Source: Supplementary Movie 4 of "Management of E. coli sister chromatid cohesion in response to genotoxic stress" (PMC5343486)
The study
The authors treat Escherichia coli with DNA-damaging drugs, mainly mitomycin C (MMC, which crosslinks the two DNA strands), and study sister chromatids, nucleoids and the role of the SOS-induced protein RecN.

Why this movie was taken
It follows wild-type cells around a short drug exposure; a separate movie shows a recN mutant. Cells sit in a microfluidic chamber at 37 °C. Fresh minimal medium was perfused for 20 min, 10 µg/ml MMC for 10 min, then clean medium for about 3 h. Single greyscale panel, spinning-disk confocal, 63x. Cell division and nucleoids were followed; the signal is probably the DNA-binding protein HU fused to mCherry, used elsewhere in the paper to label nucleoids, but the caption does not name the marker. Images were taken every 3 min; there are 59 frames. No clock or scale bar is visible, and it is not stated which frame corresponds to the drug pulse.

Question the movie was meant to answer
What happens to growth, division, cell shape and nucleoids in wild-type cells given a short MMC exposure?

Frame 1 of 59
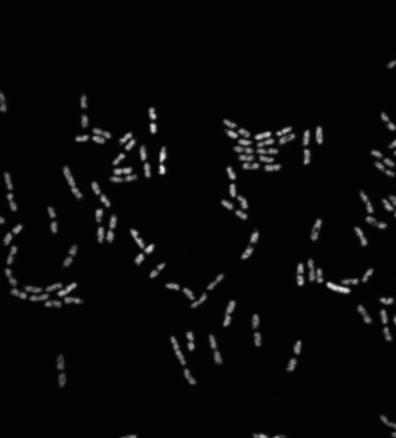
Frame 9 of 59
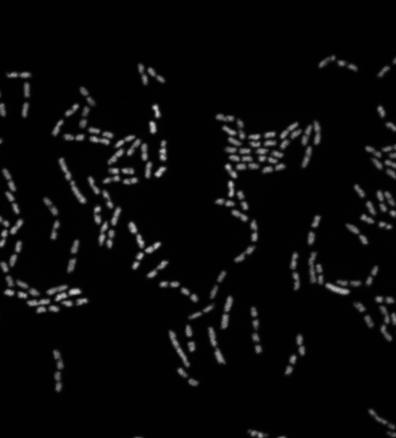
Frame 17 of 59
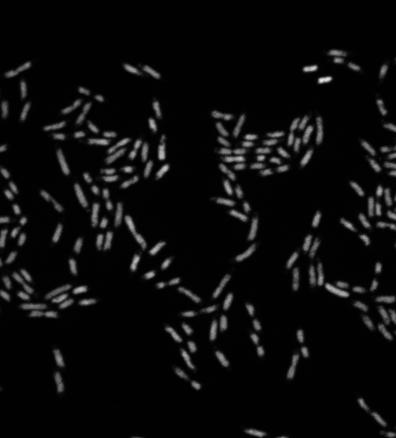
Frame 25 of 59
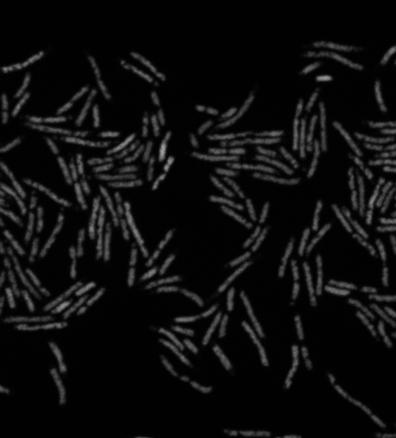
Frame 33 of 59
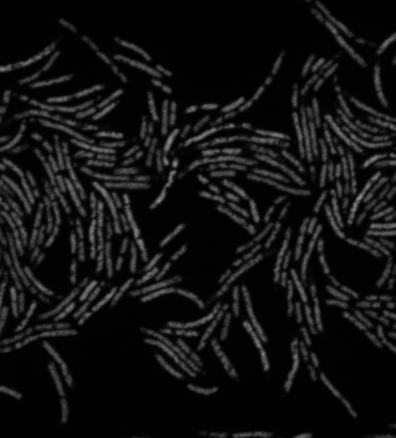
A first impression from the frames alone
Nucleoids compact even where they do not merge with a neighbour. While many pairs fuse into rods, the nucleoids in these two places become short, smooth and bright but stay separated by wide DNA-free gaps through about frame 22. Compaction and merging may therefore be separable. A cell that has already divided, or has only one mass, could still compact without any sister nucleoid to rejoin. That would fit a general nucleoid contraction, from RecN or from changed transcription or replication, with fusion following only when two contracted masses share an open cell. The notes treat the two changes together and do not use the unmerged cells to tell them apart.

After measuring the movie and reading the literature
Unfused bacterial nucleoids also shorten briefly
After a short pulse of a DNA-damaging drug, DNA masses that never joined a neighbour also shortened for a few frames (10 of 15 with a single visible lobe), and this was rare in the one movie of cells without RecN, but nobody can tell from the movie whether such a mass still hid two sister chromosomes.

The drug pulse makes many nucleoids fuse. The question is whether nucleoids that do not fuse also compact, and so whether the two events are separable. What the movie cannot say comes first: it has no septum, locus or replication marker, and there is no untreated movie.

The named places are largely as described. A fan pair and a chain pair stay apart to frame 23. Three of their four masses shorten between frames 12-13 and 16 (for example 12.5 to 8.4 px), and the gaps widen to 9-10 px. A neighbouring fan pair does fuse by frame 20.

I followed every mass that neither fused nor split over nine frames. In frames 11-19 of the WT movie 10 of 15 single-lobed masses and 39 of 57 bilobed masses shorten by more than 10%. Before the effect the counts are 0 of 14 and 1 of 22; in recN at the same frames 0 of 10 and 2 of 35. Shortening is short-lived: elongation resumes by frames 16-22.

Several results cut the other way. A coarser seven-frame median shows no net shortening of single-lobed masses (1.00, 0.89-1.12), because dips are small and not synchronous. Small masses are noisy: at a stricter threshold 4 of 23 'shorten' before the effect, against 18 of 21 during it; at a looser one only 3 of 7 do. The recN movie is not perfectly flat (3 of 9 at frames 13-21). Most brightening is shared with a rod of constant length.

So shortening without visible joining is seen. Its cause is untested. Bilobed masses clearly lose their lobes (44 of 57, against 10 of 35 in recN), which fits sisters closing up within a mass. Single-lobed masses dip equally often, which either means unresolved sisters or a contraction that needs no sister. I favour the first only slightly (0.45 against 0.35).

The source paper partly has this: Fig. 5a scores 'nucleoid compaction' in this experiment, in several lineages in both daughters after division, and Fig. 5b scores none in recN. Its text attributes merging to ordered realignment, from unchanged locus distances, without using unfused cells. Later work shows compaction in each cell half before midcell fusion, and a septum blocking full convergence (PMC12462666), and transient RecN-dependent compaction after MMC (PMC10165496).

What is left is a modest count from one field per genotype. A membrane dye with origin and terminus labels would decide whether a lone chromosome contracts.

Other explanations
1. General, sister-independent contraction, fusion only in an open cell (the reader's reading). For: single-lobed 10/15 versus bilobed 39/57, no difference; fan and chain masses shorten while their centres move apart; named masses brighten beyond the steady rod. Against: 5/15 do not; unresolved sisters cannot be excluded; Fig. 4e shows no shortening of a 188-kb locus distance at 15 min MMC while chloramphenicol does (Fig. 4g), though different conditions and scale. 0.35. 
2. Pause of elongation only. For: single-lobed 7-frame median 1.00. Against: 10/15 show a 10-24% dip, area drops 12%, pre-effect 0/14. 0.12. 
3. Brightness, focus or segmentation. For: shared gain change; threshold 0.6 gives false drops (4/23 pre-effect). Against: steady-rod length constant; effect exceeds pre-effect at all three thresholds. 0.08.

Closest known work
PMC12462666 (opened) is nearest: HU-mCherry imaging, foci in each cell half compact at quarter positions, then fuse at midcell; a septum blocks full convergence; needs RecN for the full process, though recN cells start an untimed quarter-position compaction; high-dose MMC also induces it. Differs: mainly ciprofloxacin, rich medium, persistent at high dose. PMC10165496 (opened): WT nucleoids compact transiently after 20 min MMC, recN do not; single-lobed cells not separated. PMC10714372 (opened): nucleoid fragmentation in MMC-treated recN. Odsbu and Skarstad 2014 (UV; not opened, known from citations). Left as new: only the count that single-lobed unfused masses dip as often as bilobed ones after an MMC pulse.

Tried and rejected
My own first conclusion, that single-lobed masses mostly just pause (7-frame medians), was rejected after a per-track largest-drop test. Raw brightness as compaction: rejected, the steady rod brightens too. Pixel-box measurement of that rod: set aside, neighbours enter the box. Untracked median length: confounded by fusion. First windowed run returned no output; rerun faster. Septum from faint cytoplasm: unreadable because of compression blocks.

